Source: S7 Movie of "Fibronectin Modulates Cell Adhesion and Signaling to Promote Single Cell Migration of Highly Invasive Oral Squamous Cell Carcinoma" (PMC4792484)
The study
The authors ask whether the composition of the extracellular matrix affects adhesion, signalling and migration of human oral squamous cell carcinoma cells. They compare two cell lines on different matrix proteins, including laminin (typical of the basement membrane) and fibronectin (found in connective tissue).

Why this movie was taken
It follows adhesions to the substrate in live cells of one line, SCC25 (described as highly invasive, low E-cadherin). Cells express paxillin-GFP, which marks cell-matrix adhesions, and are filmed by TIRF microscopy (63x), which shows only signal close to the glass. Display appears inverted: dark is GFP signal. Left column: cell plated on laminin (2 µg/ml); right column: on fibronectin (2 µg/ml), both for 20 min before imaging. Top row: original movie; bottom row: digital zoom of the black box. The caption says 10 min at 3 s intervals, but the printed clock runs 00:00 to 27:40 over 167 frames (about 10 s per frame if min:s); which is right is unsure. No scale bar given.

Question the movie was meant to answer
What do the paxillin adhesions look like on each coating, and how do they and the cell edge change over time?

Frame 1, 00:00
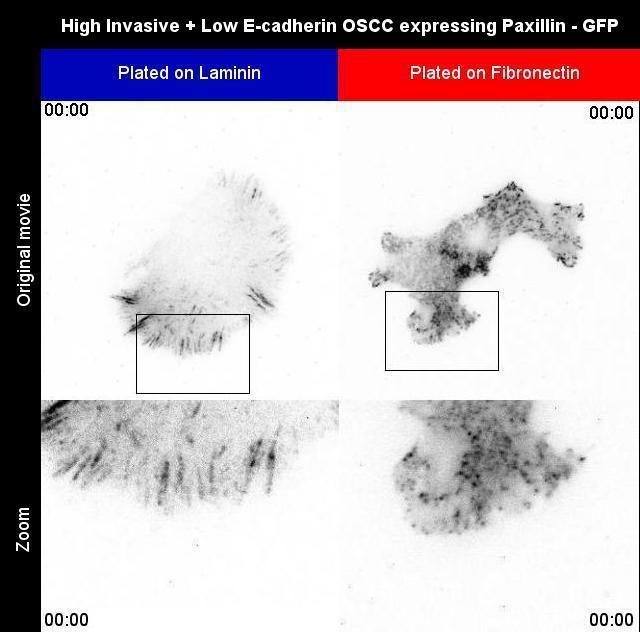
The two SCC25 cells have attached to their substrates through integrins, and paxillin-GFP reports where. Paxillin is a cytoplasmic adaptor that joins integrin clusters early and links them to FAK, Rac/Rho signalling and actin. In other cells, small nascent adhesions form beneath an actin-driven protrusion, then either dissolve or elongate along actin bundles as myosin pulls on them. Laminin is typically bound by α3β1 and α6-containing integrins, and fibronectin by α5β1 and αv integrins, so the coating could change how adhesions mature and how the edge moves. That is what the movie tests.

After 20 min of plating, the laminin cell is broadly spread with a smooth, convex outline. Its paxillin sits mostly in elongated streaks pointing outward around the rim, heaviest at the flanks of the boxed edge, which suggests adhesions aligned with radial actin and under tension. The centre holds little paxillin.

The fibronectin cell is irregular, with several lobes joined by narrower regions. Its paxillin forms many small dots, both along the margins and throughout the lobes, plus a dense central cluster, which probably means less elongated, less mature adhesions. Overall brightness may differ simply through expression level. One frame cannot show which edges are advancing or how long any adhesion lasts.

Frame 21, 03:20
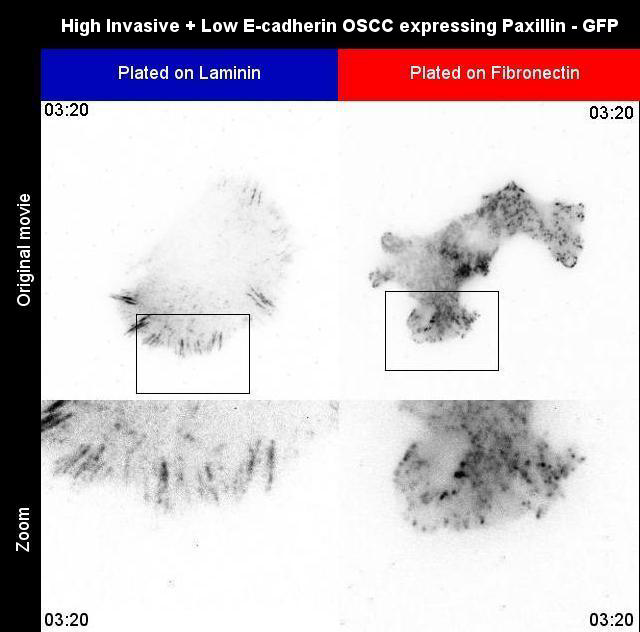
Both cells are exchanging adhesions, and each shifts one part of its edge while the rest stays in place. On laminin, the end of the cell farthest from the boxed edge draws in by about 2% of the cell's length. The faint streaks there and along the neighbouring side weaken, so paxillin is being lost where the edge gives way. The heavy bundles beside the box persist, consistent with stable, load-bearing attachments. The long streaks on the opposite flank hold their position but are somewhat weaker. At the boxed edge the two long end streaks remain, while shorter ones between them weaken or rearrange without net advance. Slight defocus softens the whole cell and probably adds to these losses.

On fibronectin, the boxed lobe fills outward along the lower side of its pointed part, by roughly 7% of the lobe's width, and new spots appear at that new margin. Many small dots elsewhere in the lobe fade, while a few bordering the paxillin-poor patch grow denser and partly merge. Some integrin clusters are probably disassembling while others recruit more paxillin, with few elongating into streaks. The other lobes hold their positions.

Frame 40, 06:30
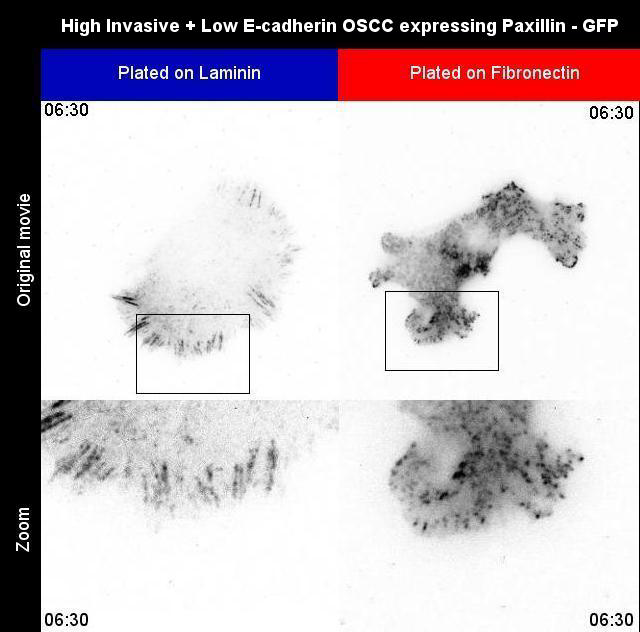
The laminin cell is shifting its footprint: the far end withdraws by a further 1-2% of the cell's length, while the flank opposite the heavy bundles spreads outward by about 3%. The boxed edge itself barely moves. There paxillin appears in more radial streaks between the long ones, making a denser row, and the heavy bundles beside the box stay put. Streaks along the whole rim also become crisper for a while, so better focus probably explains part of this, including the clearer far rim, and local recruitment the rest. On the opposite flank the long streaks keep weakening as the margin moves beyond them, which suggests that adhesions disassemble behind an advancing edge. The shared radial alignment fits growth along actin bundles, though actin is not labelled here.

On fibronectin, the boxed lobe gains distinct dots through its interior and just inside its lower margin, and the spots bordering the pale patch build into a curved chain. The whole cell's signal rises by about a tenth, so the membrane may also be settling closer to the glass. The side and lower edges creep out only slightly. Most dots stay small and roughly round, so new clusters form without much elongation, probably because they lack an aligned actin bundle or turn over first.

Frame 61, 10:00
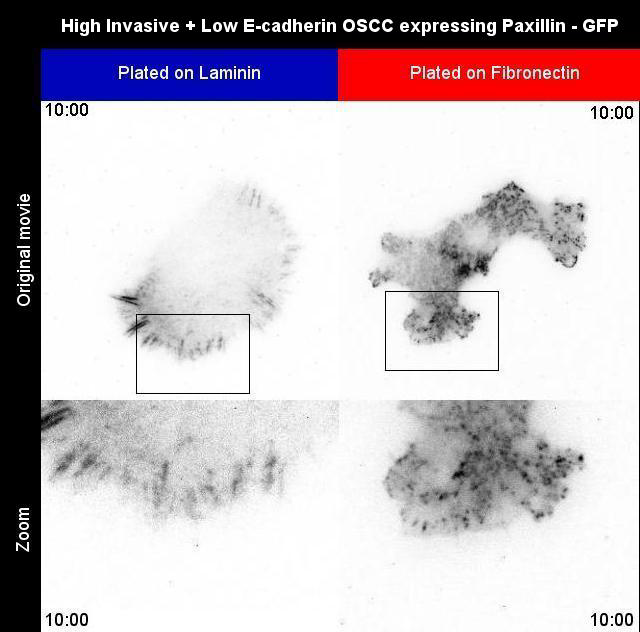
The laminin cell is advancing its boxed edge while it dismantles one set of attachments. The centre of the boxed edge moves outward by about 3% of the cell's length, with faint paxillin in the new ground, so membrane is spreading over remodelling adhesions. The heavy bundles on the flank nearest the boxed edge stay strong throughout. On the opposite flank the long streaks keep losing paxillin, though the margin there creeps outward, so the flanks differ in how durable their adhesions are. All streaks become softer over this interval, so the apparent thinning of the boxed row to fewer, broader streaks is probably defocus. The side between the heavy bundles and the far end has meanwhile pulled nearly straight, and small paxillin spots line it next to the bundles, perhaps clusters along an edge under tension.

The fibronectin cell keeps its dotted adhesions. Its boxed lobe spreads slightly at the side, and a thin, paxillin-poor margin extends below the lower row of dots. That probably reflects membrane advancing ahead of adhesion assembly. The chain beside the pale patch persists, so not every dot is short-lived; these clusters can endure without becoming long streaks.

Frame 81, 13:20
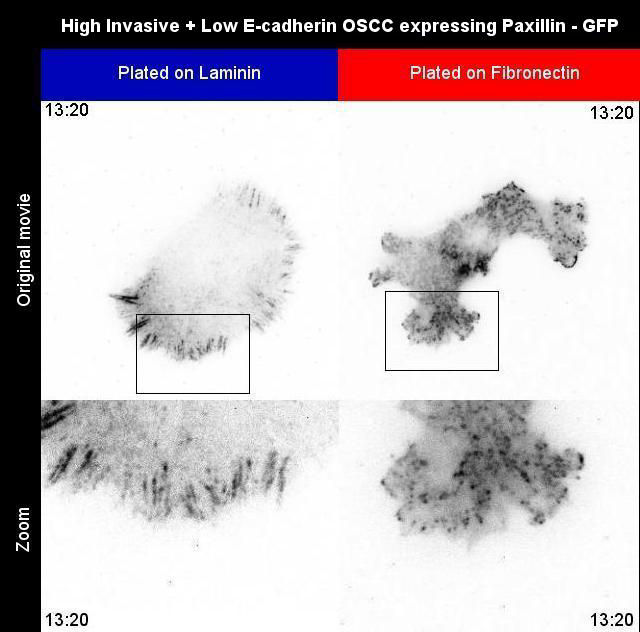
The laminin cell keeps a ring of radial adhesions around a nearly stationary edge, with slow exchange inside it. Along the boxed edge, the long central streak seen at 10:00 loses its middle and leaves a compact inner spot, while shorter streaks occupy the zone just outside it, probably by local disassembly beside new assembly. The heavy bundles beside the box persist. All the streaks then sharpen together, within about 30 s on the printed clock and around the whole rim, which points to refocusing rather than synchronous paxillin recruitment. Once sharp, the boxed row again shows many fine streaks on the ground gained earlier, so that advance was real. The long streaks of the opposite flank do not come back: they stay faint and broken, with shorter streaks nearer the margin. Those adhesions have therefore largely disassembled and are being replaced farther out.

On fibronectin, the boxed lobe remodels its margin more than its adhesion type. The side edge creeps outward, and a faint, paxillin-poor point extends from the lower margin, probably a protrusion not yet anchored by adhesions. Paxillin builds into a short arc at the lobe's opposite tip, yet most adhesions remain dots.

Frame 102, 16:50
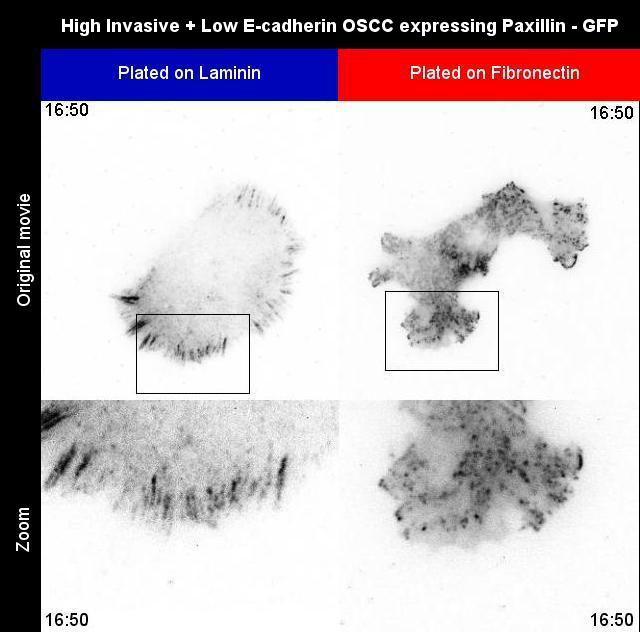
On fibronectin, the boxed lobe pushes out a broad, thin sheet with few adhesions. The faint point described at 13:20 fills out sideways within about 40 s on the printed clock, then the sheet's margin largely stalls. Paxillin dots remain mostly in the row behind it, so few adhesions assemble beneath the new membrane, which still gives a weak signal near the glass. Actin polymerisation probably drove the burst, though actin is unlabelled. At the lobe's side tip, the short arc lengthens into a dense bar along the edge, so clusters here can grow or merge, but not into the radial streaks seen on laminin.

On laminin, the cell replaces adhesions on one flank and reinforces them selectively elsewhere. Opposite the heavy bundles, the last remnants of the long streaks fade while the margin advances by about 2% of the cell's length, and new radial streaks form at the advanced rim, one of them long. At the end of the boxed row farther from the heavy bundles, one streak strengthens as its neighbours fade, probably because some integrin clusters are reinforced while others disassemble. The centre of the boxed edge creeps outward slightly. The heavy bundles persist.

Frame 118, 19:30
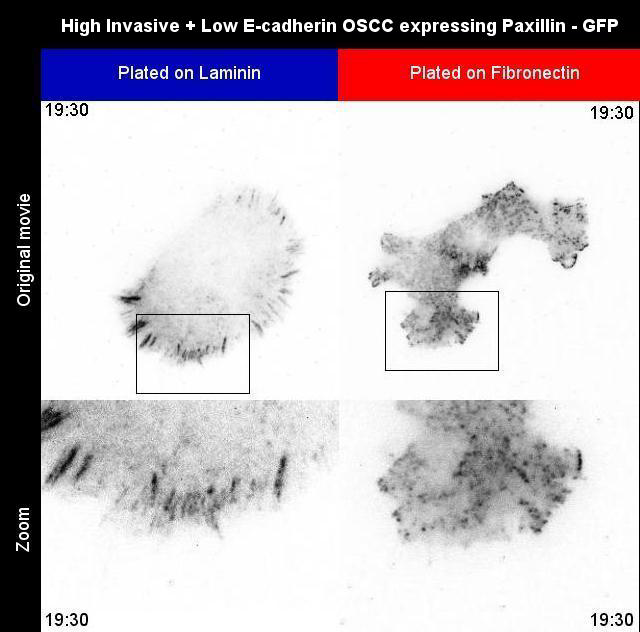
The fibronectin cell does not consolidate its new sheet. The sheet first spreads sideways, closing part of the gap to the neighbouring cluster of dots by about 17:40 on the printed clock, and reaches farthest near 18:00. It then gives back most of that last gain by about 19:20. The whole cell dims by about a tenth over the interval, so weaker dots in the row behind may reflect bleaching or focus. From 18:50, however, the sheet pales faster than the rest of the cell, so its membrane probably withdrew or lifted off the glass. The dense bar at the side tip persists, showing that adhesion lifetime varies within one lobe.

On laminin, the centre of the boxed edge sends out a narrow, paxillin-containing spike by about 18:10, which remains at 19:30. It may be a filopodium-like protrusion or a retraction remnant. Behind it, the short radial streaks and the strong end streak hold. The far end of the cell meanwhile withdraws by about 2% of the cell's length, with fainter streaks there. The outermost flank bundle loses its faint outer tip while its core remains, suggesting slight local retraction around a durable adhesion.

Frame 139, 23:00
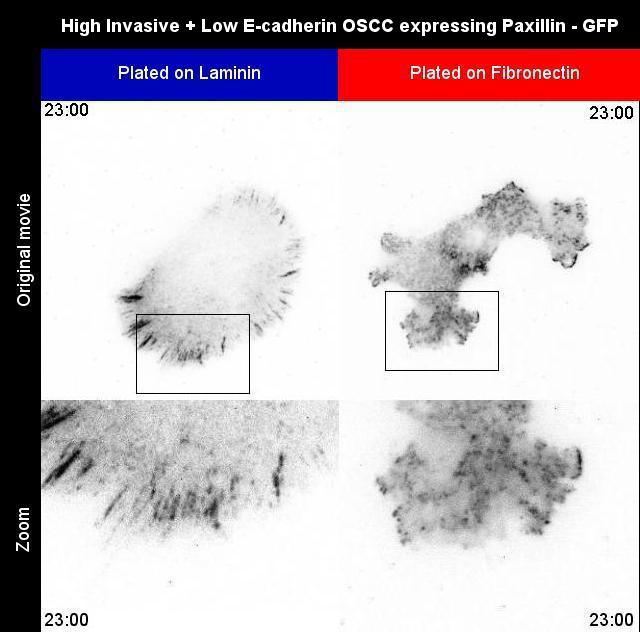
The laminin cell is building adhesions into a stretch of its boxed edge that is still moving outward, and here the new adhesions grow into long streaks. Between the flank bundles and the central row, thin radial streaks appear by about 20:40 on the printed clock, and one lengthens and strengthens through 23:00. Nearby, the older inner streak loses most of its paxillin, while the central row becomes denser farther out. Adhesions are probably forming beneath advancing membrane and elongating along actin bundles as those behind disassemble. The central spike shortens as paxillin thickens at its base, so it may be anchoring there. The strong end streak thins and becomes beaded, so its reinforcement was temporary; the heavy bundles beside the box persist, and the new streak at the opposite rim strengthens further.

The fibronectin cell repeats its protrusion without keeping it. The thin sheet pushes out again by about 20:40 to 21:20 on the printed clock, a small paxillin spot forms inside it, and both fall back by about 22:40. In other cells, such protrusion and retraction cycles follow local Rac1 and RhoA activity (PMC8942371), which is not reported here. The dots behind stay unelongated, and the side-tip bar persists and curves along the margin.

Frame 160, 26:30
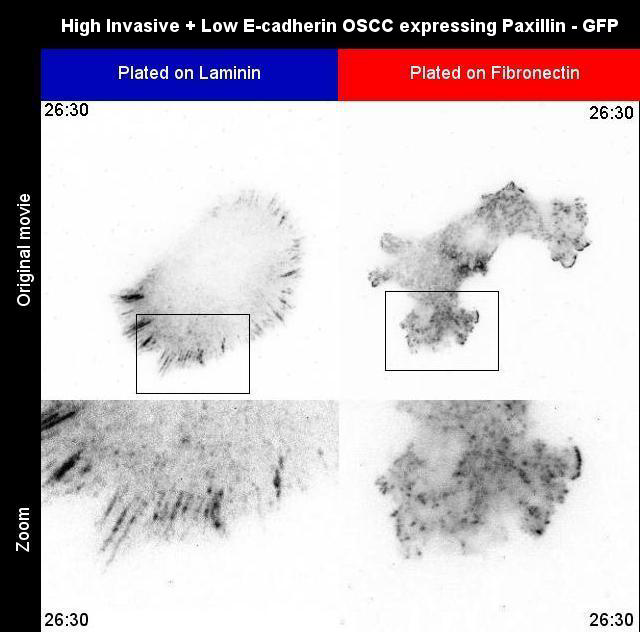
The laminin cell couples local protrusion to adhesion growth. Beside the central row, on the side toward the flank bundles, thin radial streaks extend beyond the former edge, mostly by about 24:40 on the printed clock, then gain paxillin through 26:30. Adding paxillin at their outer ends while their inner parts hold fits new integrin clusters joining behind advancing membrane, probably along actin bundles; it does not look like whole adhesions sliding. The central row resolves into separate parallel streaks, while the small streak beside the boxed flank bundle fades. The outermost flank bundle regains a faint outer tip, so the retraction noted at 19:30 was temporary. The far end withdraws by about another 2% of the cell's length, so gain on one side is paired with loss on the other.

The fibronectin cell extends the lower corner of its boxed lobe about as far as the laminin edge advances, but a few unelongated dots, not streaks, appear at the new margin. The thin sheet pushes out a third time, by about 24:40 to 25:20, and this time keeps most of the gain. The dots sharpen again by 24:10, supporting defocus as the cause of any softness at 23:00. The side-tip bar persists.

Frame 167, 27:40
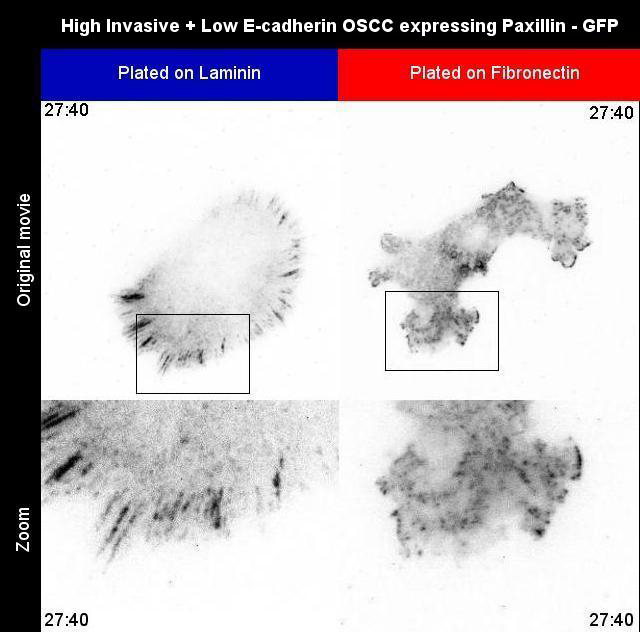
The laminin cell holds its newly gained ground by keeping the adhesions built there. The long streaks beside the central row stay in place, with paxillin concentrating in their middle parts, while neighbouring streaks in the row partly merge. A faint paxillin fringe extends slightly beyond the row, probably membrane advancing ahead of stronger integrin clustering. The heavy bundles and end streak persist, and the far end makes no further retreat in this last minute.

The fibronectin cell continues exchanging small adhesions without net movement. Several dots at the boxed lobe's lower margin weaken, while the thin sheet holds its margin but still gains few strong clusters. The side-tip bar persists.

Across the movie, the boxed edges advance by comparable amounts but with different adhesions: radial streaks on laminin, mostly unelongated clusters on fibronectin. The laminin cell also gives up about a tenth of its starting footprint, mainly at the far end, while gaining more along the boxed edge and the flank opposite the heavy bundles. It has therefore shifted as a whole around those bundles; the fibronectin cell's other lobes stayed where they were. Different integrin engagement and actin organisation could explain this, but neither was measured here, and one cell per coating cannot establish a matrix effect.

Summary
SCC25 cells hold the substrate through integrin clusters that recruit paxillin. In other cells, such clusters dissolve or elongate along actin bundles, which needs myosin-driven actin flow more than high tension (PMC3726642). At 00:00 the laminin cell carries radial streaks around its rim, while the fibronectin cell has many dots, a dense central cluster and several lobes.

The laminin cell shifts its footprint throughout. Its far end withdraws from the start, by about 10% of the cell's length in all. The flank opposite the heavy bundles advances mainly from 03:20 to 16:50, and the boxed edge in two phases, about 06:30 to 10:00 and after 19:30. The heavy bundles beside the box persist, but the long streaks on the opposite flank disassemble by about 16:50 and are replaced farther out. New streaks lengthen along the boxed edge from about 20:40, and the ground gained is held to 27:40.

On fibronectin, the boxed lobe fills outward early, then pushes out a thin, adhesion-poor sheet by 16:50. The sheet falls back and re-extends twice, keeping most of its last gain. An arc at the side tip grows into a lasting bar. Laminin defocus between 06:30 and 13:20 hid detail. Times follow the printed clock. Related work on these cells, with some shared methods, recorded every 3 s (PMC5402964), as this caption says, so true rates could be about three times faster.

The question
The movie answers partly. On laminin, paxillin adhesions are mostly radial streaks at the rim (00:00, 06:30, 27:40). The heavy bundles on one flank last throughout, those on the other do not, shorter streaks turn over, and late edge advance comes with streaks growing outward (23:00 to 27:40). On fibronectin, adhesions are mainly small dots across the lobes, with a few denser clusters and marginal bars. Dots come and go while most lobes keep their positions, and the boxed sheet advances with few adhesions and repeatedly withdraws (16:50 to 25:20). In related work, SCC25 cells on fibronectin made larger adhesions when exposed to the αvβ3-blocking protein DisBa-01 (PMC5402964), so integrin use can set adhesion size. Form and edge behaviour are clear for these two cells. Individual lifetimes are not, because of focus changes and dimming, and one cell per coating cannot establish a matrix effect.

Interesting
1. The laminin cell loses the faint streaks along the side between the heavy bundles and the far end, and that side straightens by about 10:00 while the far end withdraws and the boxed edge and opposite flank advance (00:00 versus 27:40). About a tenth of the starting footprint is lost and more is gained. This could be early polarisation around a fixed anchor. Confidence: high for the shape change, low for the cause. Test: longer tracking with actin and myosin markers, with and without myosin inhibition.

2. On fibronectin, the durable side-tip bar runs along the margin rather than radially (13:20 to 27:40). The lobe at the cell's far end carries a curved marginal line from early on (03:20) and gains a second by about 15:00. Clusters may be following edge-parallel actin, or paxillin may accumulate in folded membrane. Confidence: moderate for orientation, low for cause. Test: image actin, active integrin and a membrane marker together.

3. The fibronectin sheet advances, falls back and advances again, reaching out near 18:00, 21:00 and 25:00 on the printed clock, with few strong clusters inside it. Protrusion may outpace adhesion assembly, so early advances are not anchored; in other cells such cycles follow local Rac1 and RhoA activity (PMC8942371). Confidence: moderate for the cycles, low for the cause. Test: image a membrane marker with paxillin and a Rac1 or RhoA sensor, varying fibronectin density or activating integrins with manganese.

